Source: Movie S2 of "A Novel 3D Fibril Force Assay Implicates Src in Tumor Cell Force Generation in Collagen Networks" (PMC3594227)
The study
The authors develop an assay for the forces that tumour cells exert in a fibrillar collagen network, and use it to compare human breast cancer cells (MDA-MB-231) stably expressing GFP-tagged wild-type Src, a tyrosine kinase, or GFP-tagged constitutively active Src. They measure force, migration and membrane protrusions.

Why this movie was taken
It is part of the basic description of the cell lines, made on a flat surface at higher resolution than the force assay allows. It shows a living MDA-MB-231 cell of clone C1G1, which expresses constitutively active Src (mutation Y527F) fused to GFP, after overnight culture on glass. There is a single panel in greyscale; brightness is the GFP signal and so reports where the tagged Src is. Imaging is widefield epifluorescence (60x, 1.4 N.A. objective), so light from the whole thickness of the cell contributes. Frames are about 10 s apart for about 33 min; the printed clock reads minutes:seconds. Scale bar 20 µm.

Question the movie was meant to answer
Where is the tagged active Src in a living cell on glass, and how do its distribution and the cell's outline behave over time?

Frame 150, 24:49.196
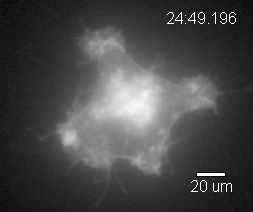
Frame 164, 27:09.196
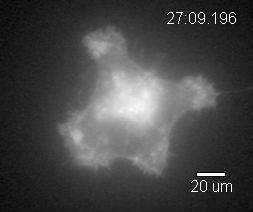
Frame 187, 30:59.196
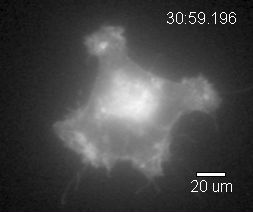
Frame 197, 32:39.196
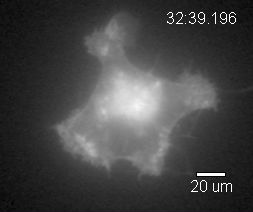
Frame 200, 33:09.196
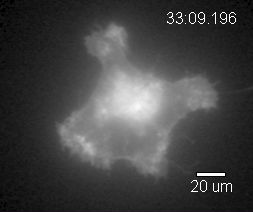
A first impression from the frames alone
A collapsed sheet condenses into a very bright Src body that travels inward, slows, and joins a second patch in a band parallel to the edge. Seen: after the left veil is lost (about 24:09), Src-GFP condenses into the brightest compact peripheral patch of the movie. It moves inward at about 2-2.5 µm/min until 27:09, then at under 1 µm/min. A second patch appears beside it, and by 30:59-33:09 the two form a band that holds position inside a newly spread margin. Most other gathered-membrane rims disperse within a minute or two, but this one persists for about nine minutes. Established: Src activity promotes ruffling, macropinocytosis and podosome-type structures in transformed cells. Inference: the patch may be more than a fold. It could be a ruffle that closed into a cluster of macropinosomes, or a fold that seeded a podosome or adhesion cluster. The slowing would mark passage from the fast-flowing lamellipodium to the slower lamella, or growing coupling to the substrate.

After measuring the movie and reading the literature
Collapsed membrane sheets leave lasting bright clumps
In one cancer cell, after a thin sheet at the edge collapses, a bright clump of tagged Src usually strengthens nearby; the clump described here slid inward about 9 µm, slowed, and came to rest beside a second one.

What this movie cannot settle comes first. It has one channel, one cell and no membrane-only marker, so whether the bright clump is folded membrane, recruited Src or an adhesion cluster is untested. The one indirect test, whether the clump gains what its surroundings lose, failed as evidence: the surround lost signal in 26 of 56 gain windows, close to the 43% expected anyway.

The reported event itself is real. After the left sheet collapses, a patch brightens, moves about 9 µm inward and slows from about 2.1 to 0.4-0.6 µm/min near frame 166. A second patch appears at the lower-left margin near frame 165, moves about 5 µm and also slows. Together they make a band about 20 µm long that stays to the end. Stage motion, focus and saturation do not explain it.

Four parts of the first report need narrowing. A dimmer patch was already there before the sheet was lost. Persistence is ordinary in this cell: an earlier patch at the same lobe lasted about 7.5 minutes, and other margins hold bright patches for 4-16 minutes. It is the brightest only by a few per cent. And slowing may be gradual, since a smooth curve fits almost as well, and the first minute was slower than the next two.

Does collapse lead to brightening more generally? An automatic count says the nearby patch was brighter after 6 of 8 outward events and dimmer after none, more than at random times (p 0.006-0.009). But the detector missed both events of this report, and only two of its eight were checked by eye. A single fixed stopping line does not hold: at the left the resting depth shifts inward by 5-8 µm between successive patches, while at the lower left it stays nearly constant.

I favour fold-back and rearward transport (about 65%). Speeds are within published actin flow, but those ranges are broad. Adhesions could still hold the patch once it stops: the Src streaks of Movie S3 are nearly fixed, so they do not resemble the moving phase. No vacuole was seen, though small ones would be hidden.

The paper marks two such patches in the first frame and speaks of ruffling and of Src in adhesions and invadopodia cores beside protrusions. It does not describe this sequence; the fixed-cell figures do not show it. Nearest in print, GFP-Rap2a brightens on retracting ruffles in the same cell line. What is left is modest: active Src patches that remain for minutes after collapse, in one cell.

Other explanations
(a) Anchoring by an adhesion or invadosome cluster, about 20% as the reason it stops. For: the authors place ca-Src in focal adhesions and invadopodia cores adjacent to dynamic protrusions; patches rest and persist. Against for the moving phase: Movie S3 streaks drift 0.01-0.13 µm/min in 16 of 17 (one 0.42, possibly a tracking switch) and look narrow, while this patch is about 7 x 9 µm and moves 9 µm. Different clone, so a weak test. (b) Active recruitment of Src, about 30% as a contributor: the mass test does not exclude it. Against: whole-lobe signal did not rise, 2692 to 2581 and 2475 to 2373. (c) Macropinosome cluster, about 10%: no dark lumen seen and no passage to the cell centre, but 0.7 µm pixels hide small vacuoles. (d) Focus, drift or display artefact, under 3%. (a)-(c) can coexist with folding, so they do not sum to one.

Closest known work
Nearest: PMC12752515 (opened, passages): in MDA-MB-231 cells, GFP-Rap2a accumulates on ruffles as they retract and is proposed to limit retraction; macropinosomes form there. Same: cell line and a membrane-linked GFP brightening during retraction. Differs: Rap2, recruitment proposed; I saw no long-lived resting patch described in the passages read. PMC2535565 (opened, passages): fast-to-slow rearward flow at a boundary tied to new adhesions, with material accumulating there and ruffling, withdrawal and regrowth. Differs: actin/phase and paxillin, no Src patch. PMC11507850 (review, opened): ruffles move centripetally and fade. PMC8355319 (opened): ruffle collisions form macropinosomes. PMC5730206 (opened): IQGAP1 in retracting areas. PMC3857171, PMC5773524 (abstracts only): Src-driven podosomes/invadosomes. Left as new: active Src as the label, and patches that stay for minutes after collapse, in one cell.

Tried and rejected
Redistribution shown by mass balance: withdrawn; surround loss in 26 of 56 gain windows, near the 43% base rate. One fixed arrest line: withdrawn for the left site, where depth shifts by 5-8 µm. Unusual persistence and formation from nothing: rejected. Abrupt speed switch: not separable from smooth slowing. Drift, focus, saturation, scaling: rejected. The lobe-total/peak correlation over 5 frames (-0.22) is too weak to use. Long tracks beside the central mask ignored as likely mask-edge maxima. Veil detector missed the two events of this report. Ten literature searches found no direct account; open PMC titles and abstracts only. (Nine call numbers are listed; that is the number of searches run.)

